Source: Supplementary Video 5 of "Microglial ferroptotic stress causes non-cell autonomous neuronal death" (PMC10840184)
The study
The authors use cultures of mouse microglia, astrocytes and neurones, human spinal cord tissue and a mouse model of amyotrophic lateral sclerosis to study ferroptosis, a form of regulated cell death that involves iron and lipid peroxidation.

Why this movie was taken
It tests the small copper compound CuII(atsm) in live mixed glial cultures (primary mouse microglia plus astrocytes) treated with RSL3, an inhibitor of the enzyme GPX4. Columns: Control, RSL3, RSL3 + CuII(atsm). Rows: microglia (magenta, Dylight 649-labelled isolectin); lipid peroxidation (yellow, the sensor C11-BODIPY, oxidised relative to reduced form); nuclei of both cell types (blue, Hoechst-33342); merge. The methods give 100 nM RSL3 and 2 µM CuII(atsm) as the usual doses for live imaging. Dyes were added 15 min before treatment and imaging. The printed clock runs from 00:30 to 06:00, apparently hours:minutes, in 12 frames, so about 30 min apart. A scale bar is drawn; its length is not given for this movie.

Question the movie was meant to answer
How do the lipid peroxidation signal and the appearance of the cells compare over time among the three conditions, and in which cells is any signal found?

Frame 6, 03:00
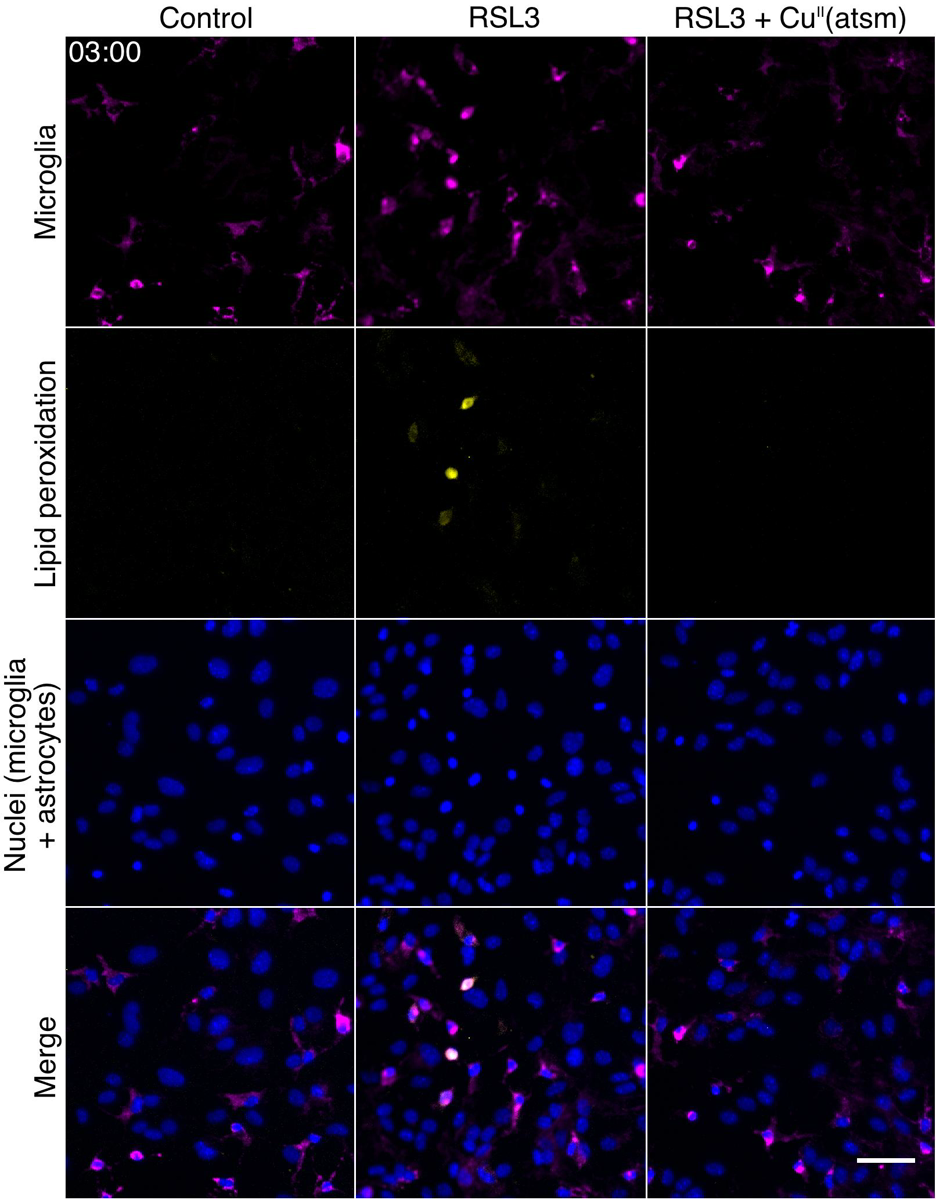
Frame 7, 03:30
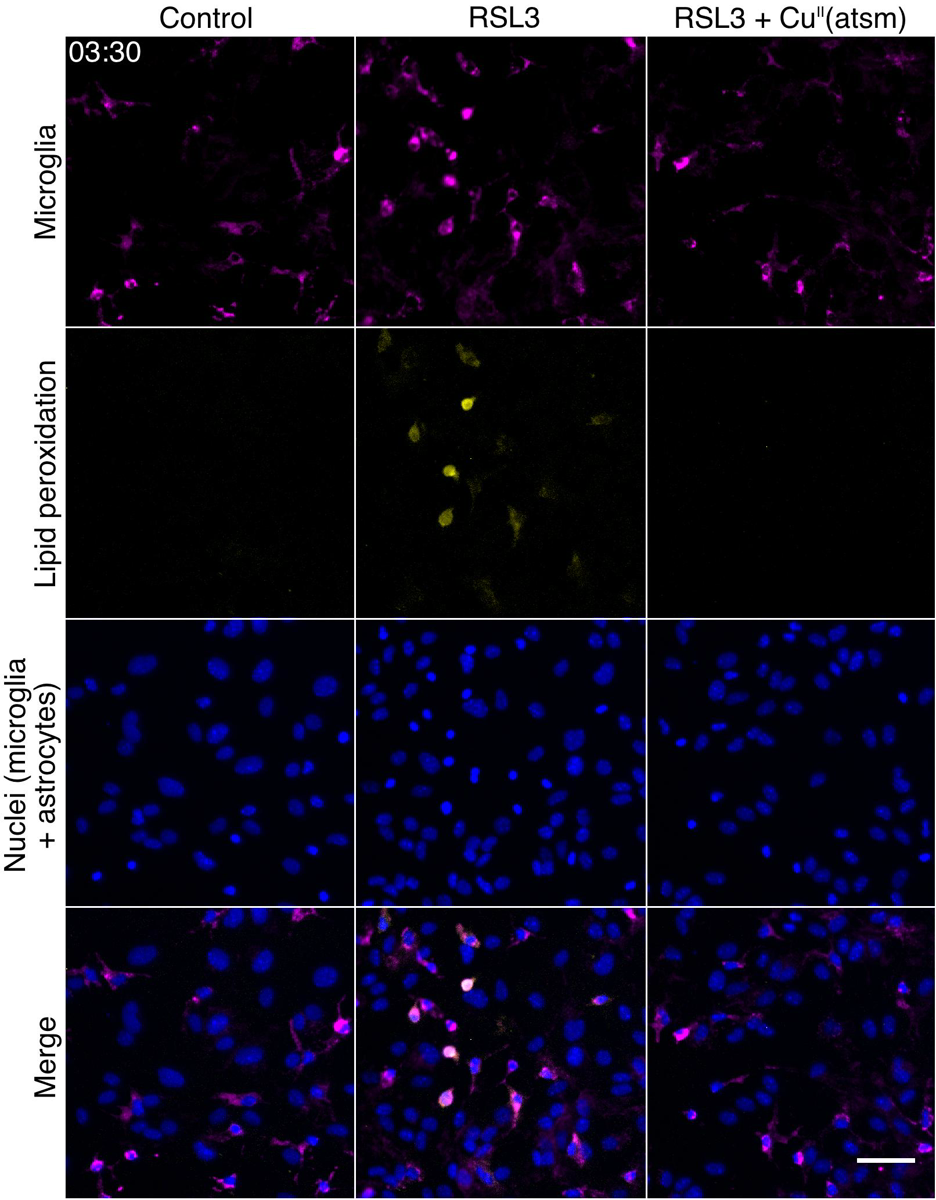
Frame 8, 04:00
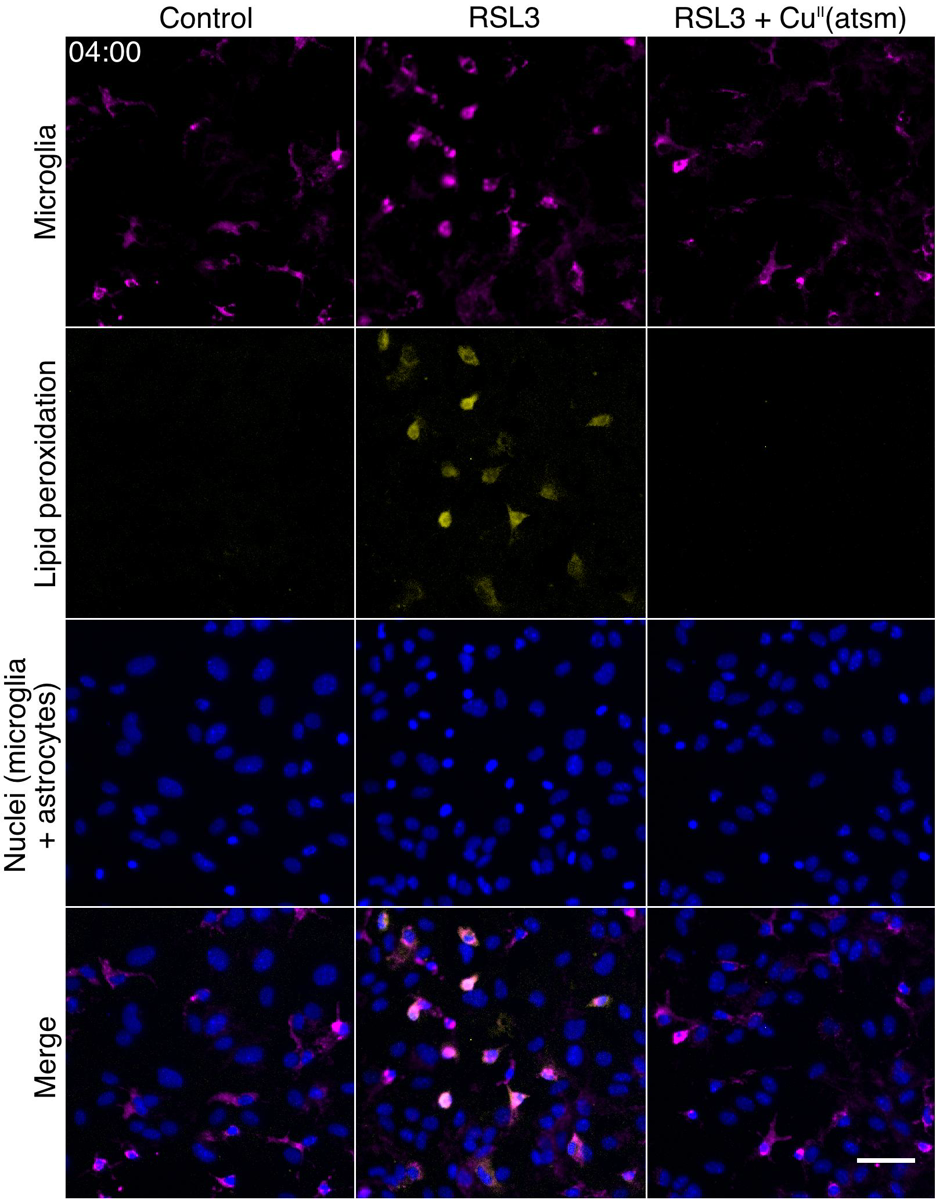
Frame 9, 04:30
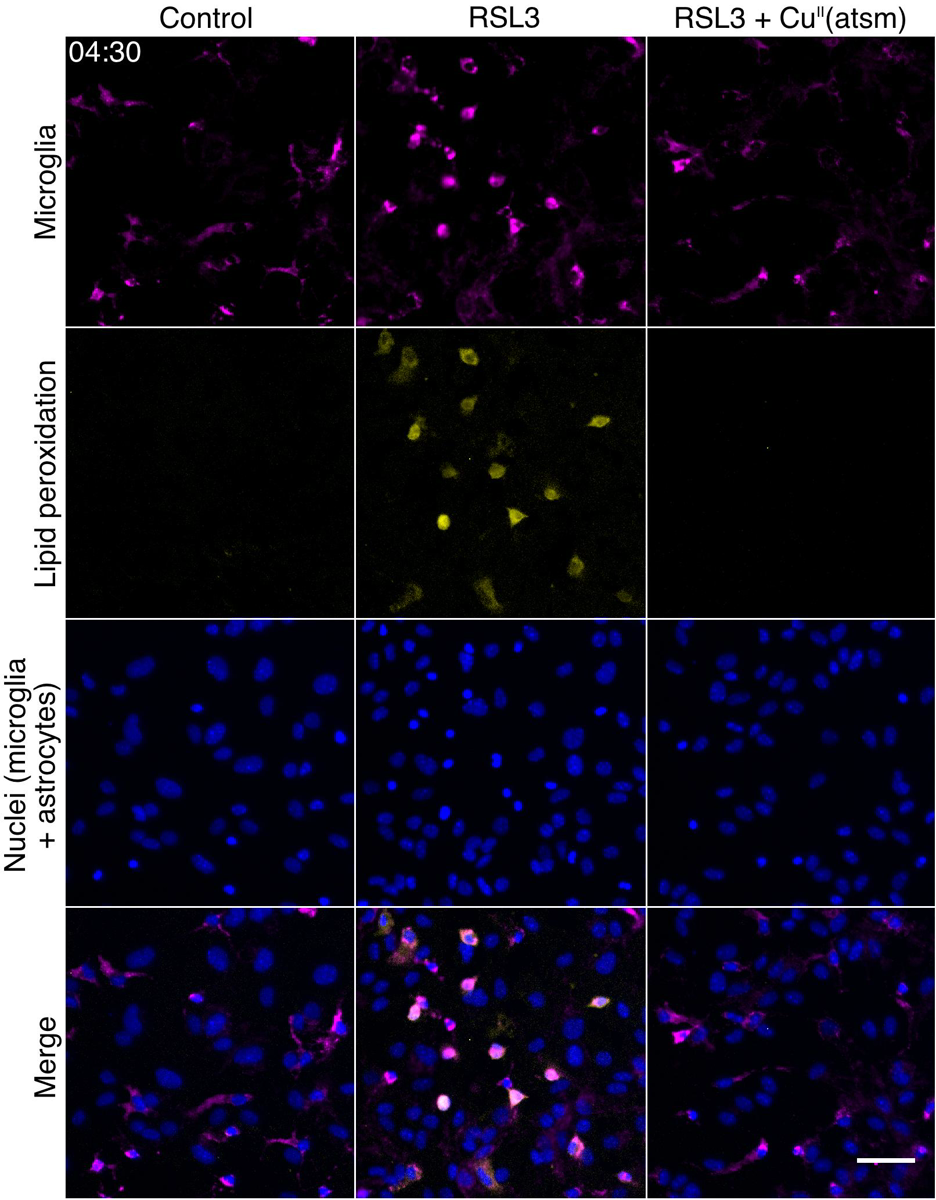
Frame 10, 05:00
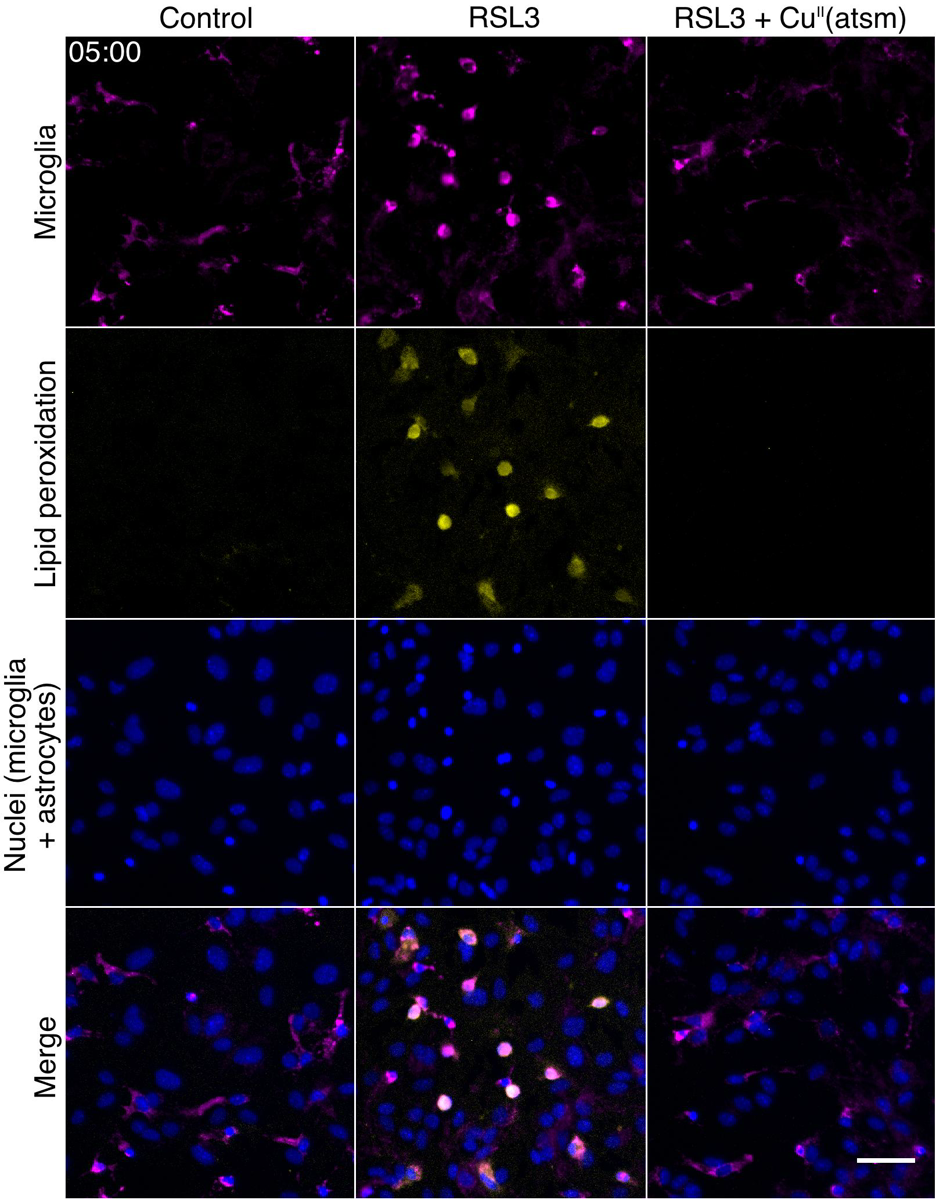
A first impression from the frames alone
Oxidised sensor peaks and then fades in the earliest rounded microglia while their bodies persist. Seen: the lower cell loses its bright core and falls to about half its signal by 04:00. The upper cell does the same by 04:30. Both keep nuclei and isolectin while neighbours stay bright or brighten. The fading follows the order of onset, which argues against a field-wide focus shift or bleaching. Established: oxidation of C11-BODIPY is effectively irreversible, so a fall should not mean that lipids were repaired. Inference: this is a late phase before or without lysis, in which oxidised sensor or membrane is lost, shed, diluted or moved, or sensor chemistry continues past its fluorescent product. If the ratio is read as 'lipid peroxidation', the most advanced cells would be scored as recovering.

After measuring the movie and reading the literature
Lipid-damage signal rises, then drops, in poisoned microglia
In some microglia treated with a ferroptosis drug, the lipid-damage signal builds up and then falls to under half within an hour or two and stays low while the cell body remains; membrane failure is the likeliest cause, but no test for membrane failure was made.

No movie carries a dye that reports membrane rupture, so the cause of this finding cannot be tested here. What is seen is clear. In Video 5 the first two microglia to oxidise both nearly halve their yellow signal in one frame step, at frames 7-8 and 8-9, and end near 39% and 47% of peak. Their isolectin holds, nuclei stay, and four measured neighbours brighten, so a field-wide cause is excluded.

The pattern recurs in three of four other movies, in some cells. In isolated microglia (Video 4), 9 of 11 end at least 28% below peak, but only 4 of 11 fall clearly before the last two frames, when the whole field also dims. In Video 1, 14 of 19 tracks show a drop over 15%, and 7 of 19 end below 75% of peak. In Video 2, 5 of 11 RSL3 and 4 of 17 erastin-plus-iron tracks do so. Video 3 is not testable.

Membrane failure is my best reading, at about 60%. In Video 4, signal peaks in the frame of smallest area in 6 of 10 falling cells, and the four early fallers enlarge as they dim. In Video 2 all 5 fallen RSL3 cells enlarge, against 2 of 4 with erastin plus iron. In Video 1, where the two dye forms are shown apart, reduced dye rises in 12 of 14 events and oxidised dye falls in 7 of 14.

Several measurements go the other way. Area shrinks in Video 1 (x0.90), and isolectin (x0.89) and Hoechst (x0.79) fall as well. The reduced-dye rise (x1.14) barely exceeds ordinary variation (90th percentile x1.13), and events were chosen by a falling ratio. In Video 2 isolectin drops with yellow in all 5 RSL3 cells. Focus or lifting could therefore contribute there, and an intact cell shedding sensor is not excluded.

The first reader's fade is confirmed. The caution that a ratio would make these cells look as if they were recovering holds for the cells counted. 'Before or without lysis' is neither shown nor excluded.

I found no mention of the fall in the source paper's passages, Figs 2 and 6, or supplementary legends; the supplementary images, including S11i-j on this experiment, could not be seen. The nearest paper opened, PMC8167089, shows oxidation, rounding, PI entry and loss of another dye in fibroblasts. What is left as new is the fall of the C11 ratio in single microglia: a new case of a known kind.

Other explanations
(1) Intact late-phase cell that sheds or redistributes sensor, no lysis (about 15%). For: body, isolectin and nucleus persist in Video 5. Against: one-frame drop then plateau, re-expansion in Videos 2 and 4; corpses also persist. Not excluded without an impermeant dye. (2) Focus, lifting or shape (about 15%). For: no z-stack; isolectin and Hoechst fall together with the ratio in Video 1 events, isolectin in 5 of 5 Video 2 RSL3 cells. Against: isolectin holds in both Video 5 cells and in 4 of 4 fallen erastin+iron cells within about 12%; a ratio should be fairly insensitive to thickness. (3) Sensor chemistry past the fluorescent product, or bleaching of oxidised dye (about 8%). For: oxidised dye falls in 7 of 14 events. Against: unsynchronised step; does not predict more reduced dye. (4) Lipid repair (about 2%): RSL3 is still present and cells stay rounded; not tested directly. (5) Field-wide bleaching or display change: excluded for Video 5; may contribute to frames 14-15 of Video 4 (mean yellow 7.6, 6.9, 6.1), although one cell still rises to 249.

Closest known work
Nearest: PMC8167089 (passages opened): single-cell confocal of RSL3-treated NIH-3T3 fibroblasts; C11 oxidation precedes rounding, PI entry follows, and final membrane disruption loses Fluo-4. Same: the sequence, and loss of a dye on rupture. Left as new: a fall of the C11 ratio itself, in microglia, followed cell by cell; I did not see that in the passages read. PMC7591475 (passages opened): macrophages, C11-BODIPY plus DRAQ7, Operetta every 30 min; high lipid ROS before permeabilisation; cytometry excludes permeabilised cells. PMC10987646 (passages opened): oxidised-C11-positive fraction of macrophages maintained at later times to 120 min, which is a population result that does not show a fall. PMC10657445 (passages opened): swelling activates NINJ1; Sytox-positive cells excluded from C11 measurement. PMC11947162 and PMC11283900 appeared in searches only, not opened.

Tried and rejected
Field-wide bleaching, lamp or display change and saturation: rejected for Video 5. Focus: not a sufficient cause in Video 5, not rejected for Videos 1 and 2. First crop montages were centred on the wrong cells and redone (then). Pure swelling (dilution): rejected, since area x median yellow falls (Video 4 cell 10, about 68k to 39k) and area shrinks in Video 1. Pure reduced-dye gain: rejected, since oxidised dye falls over 5% in 7 of 14 events. Yellow was checked to fall with reduced dye at equal oxidised dye, as a ratio should. Withdrawn on re-reading: that isolectin holds in general, that 10 of 11 Video 4 cells all fall independently, and that 100 nM RSL3 probably kills these microglia.

